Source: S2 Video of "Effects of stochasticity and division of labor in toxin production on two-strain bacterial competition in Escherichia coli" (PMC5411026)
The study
The authors mix two E. coli strains on agar and follow each mixed colony from near single cells to a mature colony. Strain C makes the toxin colicin E2; only some C cells switch to making it, and they lyse to release it. Strain S is sensitive to it. The SOS inducer mitomycin C is used to change the fraction of producers.

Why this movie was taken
It is an example time-lapse of one C–S competition. The text indicates no mitomycin C was added (not stated in the caption). About 150 cells, C:S about 1:100, were spotted in a circle about 450 µm wide on M63 agar at 37°C. Bright-field (grey) is overlaid with colour: magenta is S (mCherry, expressed continuously), green is C (YFP, driven by the colicin promoter, so it reports toxin expression). Single panel, stereomicroscope; four zoom levels were used, so magnification changes during the movie. Printed clock 0 to 2910 min; no scale bar visible.

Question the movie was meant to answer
How does the area held by each strain change as the colony grows, and what is the composition at the end?

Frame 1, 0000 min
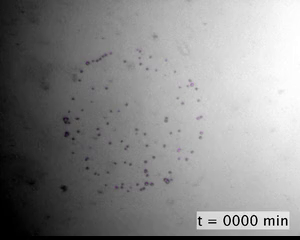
Two E. coli strains share a patch of agar and its nutrients, and one carries a costly weapon. Strain C encodes colicin E2, a DNase normally held off by the LexA repressor. When the SOS response relieves that repression, individual C cells make toxin and a lysis protein, then die releasing it. The remaining C cells survive because an immunity protein neutralises the toxin. From other work, S cells take colicin E2 in through the BtuB receptor and the Tol system, and it cuts their DNA. A few C cells thus sacrifice themselves to clear ground for their kin, and the movie asks whether this can overcome a roughly hundredfold minority.

At the start, the founders are scattered as isolated cells or tiny clusters with bare agar between them, so neither strain yet holds territory. Many sit along the rim of the spot, probably carried there as the droplet dried. Faint mCherry marks several founders as S. No YFP is evident, so no cell is detectably expressing the colicin promoter. That does not show C is absent: an uninduced C cell carries neither signal, and at 1:100 only one or two are expected. Where those few landed, and when they switch on, may therefore strongly influence the outcome.

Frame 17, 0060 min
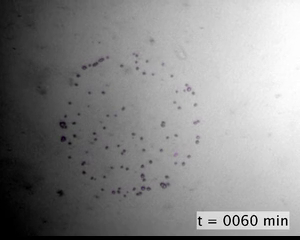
The founders are settling into slow growth on minimal agar, staying where they landed and starting to build separate microcolonies. Over this hour most keep their positions relative to one another, so the cells are not swimming or mixing, and each lineage will expand from its own founding site. The clearest gain is along the crowded upper rim, where adjacent spots in the chain of cells have thickened and begun to join. Isolated founders barely change, which would fit a lag or only about one division, too little to resolve reliably at this magnification. M63 requires cells to make most of their own building blocks, so slow early growth is expected.

YFP is still not evident, so there is no sign of a C cell strongly expressing the colicin promoter. No S cluster visibly collapses or leaves a cleared zone either. Open agar still separates most lineages, so competition for space is probably only local, among close neighbours on the rim.

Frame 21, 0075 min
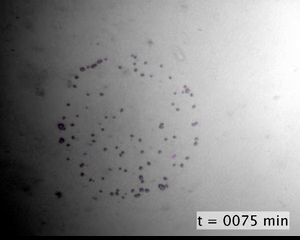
The microcolonies are still in their slow early phase, and 15 minutes brings no clear growth, death or switch in gene expression. That is expected if a doubling on this minimal agar takes longer than the interval, probably about an hour or more. The founders keep their spacing while the whole pattern shifts together, which is stage drift rather than motility.

mCherry is uneven among the founders: one isolated spot inside the ring stands out, while similar neighbours show almost none. Since S expresses mCherry continuously, most of those dim neighbours are probably S cells with too little reporter or too few cells to detect, rather than C. The signal looks slightly clearer in the large cluster on the lower rim, but too slightly to count as a rise in expression.

YFP remains undetected and every S cluster persists, so nothing yet points to colicin release.

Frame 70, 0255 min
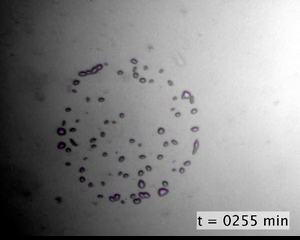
The microcolonies have entered sustained growth, and neighbouring lineages are starting to collide. Over these three hours most founders enlarge steadily in place, and the typical isolated colony roughly doubles its outlined area. The upper-rim chain fuses into one strand, and close pairs inside the ring merge into single rounded colonies. mCherry becomes clearer in the larger rim clusters, probably because more S cells are stacked in the light path rather than each cell making more reporter.

Growth is uneven. Some founders barely enlarge, which would fit longer lags or fewer starting cells. The isolated mCherry spot I singled out earlier keeps its signal but stays tiny, so it was probably a non-dividing cell or fluorescent debris, not a vigorous S founder. One inner-left microcolony has become markedly elongated. Aligned rods dividing end to end could do this, as could filamentation from blocked division, and single cells are not resolved.

YFP remains undetected and no established S cluster is cleared, so early lag and founder spacing, rather than visible toxin action, still set who gains ground.

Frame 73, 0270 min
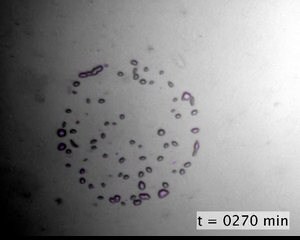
The microcolonies keep growing slowly in place, and 15 minutes brings little beyond tighter joins between lineages already in contact. Along the upper-rim strand the notches between former founders are smoothing out, and a touching pair on the lower rim now reads as one body. Daughter cells are probably filling the gaps as they push outward. Most isolated colonies gain too little to measure, which fits an interval well short of a doubling.

Two elongated rim patches on the right deserve watching. One lies against the brightest mCherry cluster, and the other forms the tail of a longer colony whose head carries mCherry. Both patches look grey. They could be uninduced C, but thin layers of S with too little reporter to detect are at least as likely, given the 1:100 ratio.

YFP is still undetected and no S colony is shrinking, including those beside these patches, so colicin release has no visible effect yet.

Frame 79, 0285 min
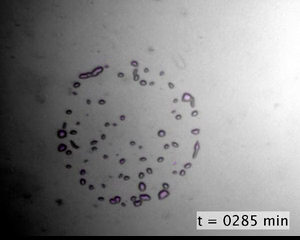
Several interior microcolonies are now showing themselves as S. mCherry becomes just detectable in the largest isolated colony inside the ring and in a few smaller neighbours that looked grey before. More S cells in the light path probably carried them over the detection limit, since S makes mCherry continuously. This supports the earlier reading that most grey colonies are dim S rather than C. The gain is faint, though, and a small change in fluorescence background could add to it.

Growth begins to split by place. Rim colonies still spread by about the same few percent as in earlier quarter-hours, while interior colonies on average gain no area; so short a pause could still be noise. On the upper rim, a touching pair draws into one elongated body, and the grey patch beside the brightest mCherry cluster now abuts it more closely. That patch and the grey tail lower on the rim still lack either marker, so their strain remains open. The tiny mCherry spot still does not grow, so it is probably not dividing.

YFP remains undetected and no S colony recedes, even at these contacts.

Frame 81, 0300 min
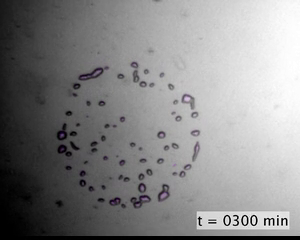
Growth is turning neighbouring founders into shared territory on the rim, while the interior microcolonies appear to be stopping. For half an hour the typical interior colony has gained no area, after adding about 5% every 15 minutes until 0270 min; rim colonies keep spreading. On the lower rim, the large mCherry cluster and the smaller, mostly grey colony beside it have met and now share one outline, and the last notches in the upper-rim strand are smoothing out. The grey tail on the right rim reaches slightly farther along the rim, so its cells are probably still dividing.

mCherry is clearer in the largest isolated interior colony, and a smaller one in the lower interior that looked grey now shows it, adding another likely S lineage. Some interior colonies could therefore be piling into a second layer instead of spreading. But a near-simultaneous stop in many separate lineages, large and small, also suits a diffusing inhibitor, and colicin from one or a few lysed C cells is a plausible one.

YFP is still undetected, but a single lysing producer might be too dim to see here. No S colony is cleared, including those beside the grey rim patches, which could still be either strain.

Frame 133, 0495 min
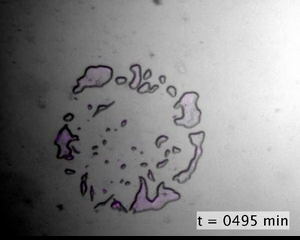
Growth has split sharply: rim lineages expand and fuse, while most small isolated microcolonies, which had been growing until about 0270 min, stay arrested. Their outlines hold nearly constant for over three hours, and their mCherry mostly levels off from about 0330 min too, so unseen thickening is unlikely to explain most of it. Nutrient exhaustion is also a poor explanation, since the densest groups grow best. Early colicin release is the most likely cause, though no lysis is seen. In other competitions of this study, colonies stop the same way where S was reported killed or both strains died out, even with no clear YFP; where C won later, separate colonies kept growing and closed the field by this time. Large rim groups may have escaped through distance or sheer cell number.

On the rim, the two large lower patches become one and the left group consolidates. mCherry becomes paler in the formerly brightest cluster, suggesting sheet-like expansion. The grey arm beside it has fused with it and with a small S colony beyond; mCherry stays strongest near those two ends, so the arm could still be C. The lower tail has become a faintly positive band.

Some colonies are drawn into pointed slivers, perhaps by aligned rods, surface water or filamentation of DNA-damaged cells. YFP remains undetected.

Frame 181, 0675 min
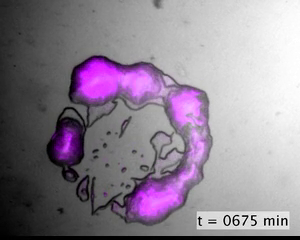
The S-rich patches have switched from spreading as thin sheets to piling up in layers. Inner outlines first appear well inside the largest upper-rim patch and one right-rim patch, then widen and multiply into terraces. In other E. coli microcolonies, growth pressure builds until cells near the centre are forced out of the plane (PMC4208374); that is probably happening here. mCherry lags slightly, then climbs steeply in the last hour or so, because stacked S cells add to the light path. At the same time the upper, right and lower rim patches fuse into one arc, overrunning small colonies between them, while most isolated interior microcolonies remain arrested.

The layering also exposes a likely second strain. In the right-rim patch that absorbed the grey arm, a gap without mCherry opens in the second layer from about 0600 min. By 0675 min sharply bounded mCherry-free strips lie along its outer edge and across it, though the cells there are stacked like their mCherry-bright neighbours. They are the best candidates for uninduced C so far. A weaker candidate is the thin, mCherry-free lobe joined to the left-rim patch, since other equally thin sheets do show a faint trace. YFP is undetected, and no large S patch retreats.

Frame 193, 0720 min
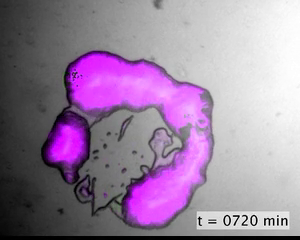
The S population keeps thickening and closing the ring, which makes the mCherry-free strips in the right-rim patch stand out as possible C territory. mCherry rises fastest by 0705 min, as stacking layers fill the upper and lower patches and overrun the thin sheets between them. Many small interior colonies remain stalled.

In the right-rim patch, the sharply bounded areas at the outer edge and along a seam toward the ring's interior still lack mCherry while the surrounding S cells brighten. Sectors of uninduced C could do this, since dividing cells keep kin together; S that lost its reporter remains possible, but a mere gap in layering becomes less likely as the patch thickens. The thin lobe above the left-rim patch is now largely absorbed by S-rich growth and can tell us little more.

Faint YFP-channel traces appear for the last half hour along the upper-left edge and beside the lower patch. They hug the margins of the brightest S, away from the mCherry-free areas, so background is likelier than early colicin-promoter activity. The tiny dark specks in the brightest S area look like saturated overlay, so they are not evidence of lysis.

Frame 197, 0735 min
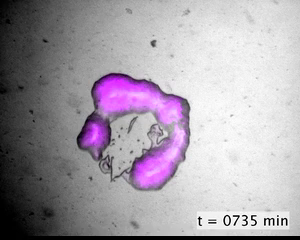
The colony has not shrunk: magnification drops here, and the stalled interior microcolonies draw together in about the same proportion as the S-rich arc. Its overall outline therefore gained only slightly in 15 minutes, and mCherry brightness cannot be compared across the switch. Local growth still shows at the left rim, where the S patch looks broader relative to its surroundings and presses farther into the thin sheet separating it from the upper arc, so the ring is close to sealing there. In the thin S lobe inside the right rim, an inner outline becomes clearer, probably a second layer starting.

The mCherry-poor outer edge and seam on the right persist at the new zoom, so they are probably real patches lacking S signal and still the best candidates for uninduced C. By contrast, the YFP-channel traces I raised earlier are gone, which favours background or channel misalignment over colicin expression, although weak signal could be lost at this zoom. No S retreat is evident.

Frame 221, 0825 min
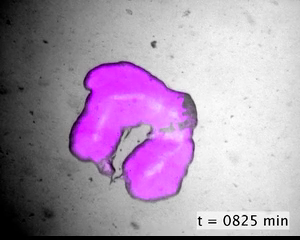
The S population is growing fast on every free front, and with magnification constant across this interval the gain is real. The left patch fuses with the upper arc by about 0780 min. S then presses outward and into the hollow, burying many stalled microcolonies. The thin lobe inside the right rim gains mCherry and joins the advancing mass, which fits renewed layering of S. The hollow shrinks to a slot still open at its lower end.

The mCherry-free patches now separate more clearly. As thickening S carries mCherry nearly to the colony margin elsewhere, the right outer edge stays unlabelled and widens outward as a jagged wedge. Its cells are therefore probably dividing non-S lineages, most likely uninduced C, though reporter-negative S remains possible. The inner seam instead is drawn thin and broken up, probably squeezed or overgrown by S from both sides. A place at the frontier thus seems to favour this minority.

YFP is undetected and S does not retreat from either boundary, so no toxin effect is visible.

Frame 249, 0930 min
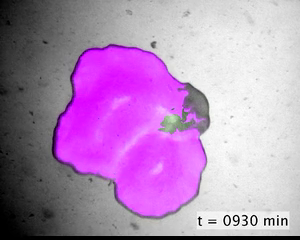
Strain C has declared itself: faint YFP appears beside the inner seam around 0870 min, then brightens and spreads through 0930 min. Cells there are now expressing the colicin promoter detectably, and grey-green strips link them to the right-hand wedge, making uninduced C the likely identity of much of that wedge. I was too quick to read the seam as simply overgrown: C probably persisted there. Induction begins deep in the colony, not at the growing edge, so crowding, starvation or DNA-damage stress may be relieving repression, though stacked weak expressers could also cross the detection limit.

mCherry disappears locally where YFP emerges. This could be the first S loss to toxin, but displacement by C, or overlay display favouring the stronger signal, could look the same.

Meanwhile S closes the hollow by about 0885 min, leaving a pale suture, and keeps advancing outward. The wedge bulges outward too, so any toxin effect is still local.

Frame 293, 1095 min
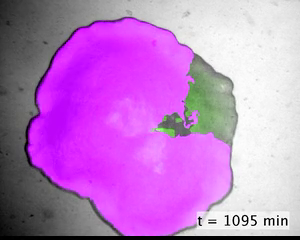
Strain C is switching on the colicin promoter across its whole sector. YFP spreads outward from the seam between 0975 and 1095 min, confirming that much of the right-hand wedge is C. The newest growth at the margin stays dimmest, perhaps because those cells are better fed and less stressed, or simply because the layer there is thinner.

C's visible area more than triples while S gains roughly 1.6-fold. Part of that is C emerging where mCherry strands crossed it, but after most of these have gone, from 0975 min, C still gains about 1.8-fold against roughly 1.4-fold for S. Its front advances about as far as S's, so induction brings no obvious growth cost yet.

The first bright YFP patch fragments from about 1035 min into grey gaps between bright remnants. Producer lysis could empty cells of YFP, but the sharp edges may come from overlay thresholding or saturation, so release is unproven.

Thin mCherry strands inside the wedge mostly vanish by 0975 min, through killing or overgrowth. Yet an S hook against C persists, and the main S boundary does not recede; S keeps filling the lower-left notch.

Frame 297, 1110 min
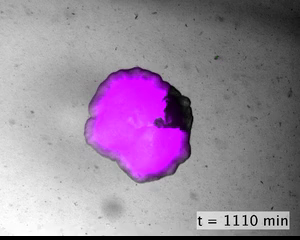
Both strains are essentially holding the same territory. Magnification drops at this frame, so the smaller colony does not mean retreat, and once rescaled its outline and the main C-S boundaries match those of 15 minutes ago. YFP disappears across the whole C sector at once, which fits lost sensitivity or new display scaling far better than synchronous shutdown or lysis. C cells there are probably still expressing the colicin promoter, but this frame cannot test it.

At this setting mCherry fades toward the S margin all around the colony. S makes mCherry continuously, so the fade probably reflects a thin growing edge around a thicker interior. C's dim outer margin could have the same cause, which weakens my earlier idea that its edge cells are less stressed.

A weak mCherry haze covers C's inner part; scattered light from bright S or a few S cells buried there could explain it. The S hook is no longer distinct, but that is not evidence of killing.

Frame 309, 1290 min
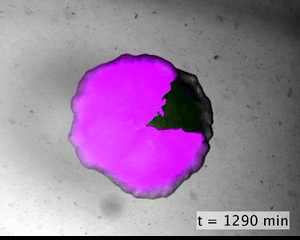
Strain C is turning its small sector into a widening wedge at the growing edge. C's area grows roughly 2.5-fold while S gains about 1.6-fold, so C's share rises from about a tenth of the colony to about 15%. Most of that gain is new growth at the frontier, where C's arc lengthens faster than the colony perimeter. S cells at the flanks may be killed or slowed by colicin, but C's outward bulge could also widen the wedge without toxin.

YFP returns by 1170 min at the sector's inner tip, then spreads outward, fastest after 1230 min, supporting a detection loss at the zoom change. C's newest rim still lacks YFP, either uninduced or too thin to register.

The inner boundary barely moves after 1170 min and jagged S projections persist, so older S is not being visibly cleared. YFP is now continuous where it earlier fragmented, so those gaps were probably an overlay effect rather than lysis.

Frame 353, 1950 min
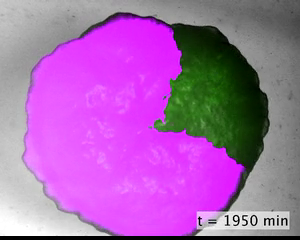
Strain C keeps gaining ground where new territory is made, at the growing edge. Its sector expands roughly 3.6-fold while S gains about 2.5-fold, raising C's share from about 16% to just over a fifth. The radius grows almost linearly, which fits division mainly near the rim. Both C flanks veer into S territory out there, while the inner boundary stays almost fixed.

Released colicin could be slowing S at these flanks, but C's front also advances somewhat faster than much of S's, which could widen the sector without toxin. The static interior does not prove old S is alive, because dead intact cells can retain mCherry.

YFP brightens and reaches nearly to C's margin, most clearly after 1710 min, and stays strongest inside. Colicin-promoter activity probably rises as cells crowd or starve, though thickening and reporter accumulation contribute.

A faintly YFP-tinted arc appears at the upper-left S margin by 1830 min. It could be a separate C lineage or thin S with background signal.

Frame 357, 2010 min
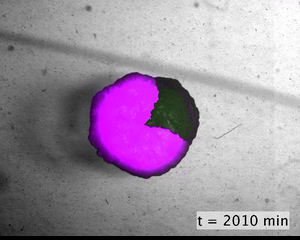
Neither strain visibly gains or loses territory over this hour. Magnification drops again, and once the colony is rescaled, the C–S boundaries and both points where they reach the margin fall almost where they were. C still holds a little over a fifth of the area. A few percent of rim growth could be hidden by the zoom change.

The S margin that had run out of view is now visible, and it carries no second obvious C sector. C's gain therefore traces to one wedge rooted near the colony's centre, and S remains continuous up to its boundary with no cleared strip.

YFP dims throughout C and drops out at its rim, as at the earlier zoom change, so this is probably lower detection rather than promoter shutdown. The upper-left arc I flagged now shows weak mCherry and no YFP, favouring thin S. But a similar mCherry haze crosses C's outer margin, probably stray light, so that identification stays tentative.

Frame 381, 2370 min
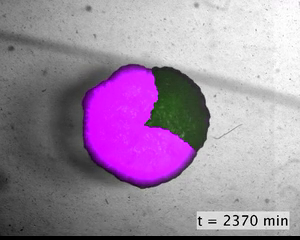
Strain C is still gaining ground through faster edge growth. Its area rises about 1.6-fold against roughly 1.3-fold for S, taking C from about 22% to 26% of the colony. C's front advances farther than S's slow left side but only slightly ahead of S's lower side, so colicin damage, uneven nutrients or moisture, or C's bulging front could all contribute. Both boundaries bend into S in the new growth while the older boundary and apex stay fixed, and no cleared strip opens between the strains.

The colony's radial advance slows slightly over these six hours, which would fit dwindling nutrients or drying agar.

YFP rises gradually and reaches almost to C's rim, strongest in the inner and middle sector. Colicin-promoter activity is probably increasing or YFP accumulating as layers thicken; lysis is unresolved. The upper-left S margin gains mCherry without YFP, strengthening its identification as S.

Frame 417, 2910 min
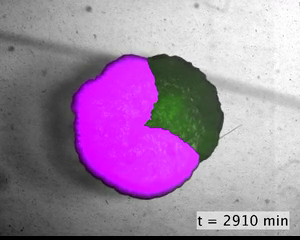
Strain C keeps widening its wedge at the growing edge, but the movie ends with the strains coexisting. C's area grows about 1.6-fold against roughly 1.3-fold for S, so C ends near 30% and S keeps the majority, a large gain from an inoculum of about 1%.

The clearest new sign of interaction is at the lower C-S contact. From about 2610 min the S corner there hardly moves, while S farther along the margin keeps advancing and C grows past it, leaving a step. The faint mCherry fringe seen at growing S edges also shrinks there, consistent with S thickening instead of spreading. Colicin diffusing from lysed C cells could be stalling these neighbours, though competition for nutrients could too. The upper flank shows no such stall.

Older boundaries stay fixed and no cleared strip forms, so takeover is limited to new growth. YFP rises mainly in C's inner sector, suggesting promoter activity or reporter accumulation in older, crowded cells; its broad outer zone remains dim.

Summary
Two E. coli strains compete for agar space. Founders form separate microcolonies that all grow until about 270 min. Then most small, isolated colonies stop, while crowded rim lineages spread, fuse and pile into layers (300–735 min). S closes the central hollow by about 885 min. From about 600 min, mCherry-free gaps open in a thickening right-rim patch; they persist and bulge outward. YFP appears at their inner end from about 870 min and spreads through the wedge by 1095 min, identifying it as C with an active colicin promoter.

After that C widens as one wedge, mostly in new territory, while older boundaries stay nearly fixed. From about 2610 min, S stalls at the lower contact as C grows past it. From other work, SOS-induced C cells lyse to release colicin E2, while immunity protects their kin. Here, lysis and S death are not resolved. The early arrest probably reflects toxin from a few early producers; C's later gain could reflect toxin, faster edge growth or both.

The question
Both strains gain area throughout the later movie, but C gains proportionally more. Its share rises from just under 10% at 1110 min to 15% at 1290, just over 20% at 1950, 26% at 2370 and 30% at 2910. The movie therefore ends in coexistence, with S at about 70%. In a related study, S usually outcompeted C without mitomycin C (PMC7055308). The movie answers the question partly. Final composition and the late trend are clear, best seen at 1290, 1950, 2370 and 2910 min. Before about 870 min, C without YFP cannot be told for certain from dim S, so early shares are unmeasured. Zoom changes make only proportions comparable across them. Area also counts dead but intact cells, and the cause of C's late gain stays open.

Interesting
Small colonies stop together at about 270 min while rim groups expand. I am confident of the pattern and moderately confident that colicin caused it. In companion competitions, colonies arrest the same way where S was reported killed or both strains died out, even with no clear YFP, but keep growing where C won later. Missing YFP therefore does not exclude release. Spotting S with toxin-null C would test it, and an arrest there would instead point to founder number or moisture.

YFP starts in C's older interior and remains strongest there, with a dim outer zone at 2910 min. Without mitomycin C, few cells express the promoter in exponential growth and more do on entering stationary phase (PMC4353708), so starvation may induce it; thickness and reporter accumulation could mimic this. I am moderately confident the gradient is real. A constitutive second reporter in C, with confocal sections, would test it.

S stalls at the lower C contact but not the upper, leaving a step by 2910 min. Local colicin exposure could do this, as could nutrient competition or uneven agar. My confidence in toxin is low to moderate. Replicates with toxin-null C or colicin-immune S, plus a dead-cell stain, would test it, and would show whether C's widening needs toxin at all.

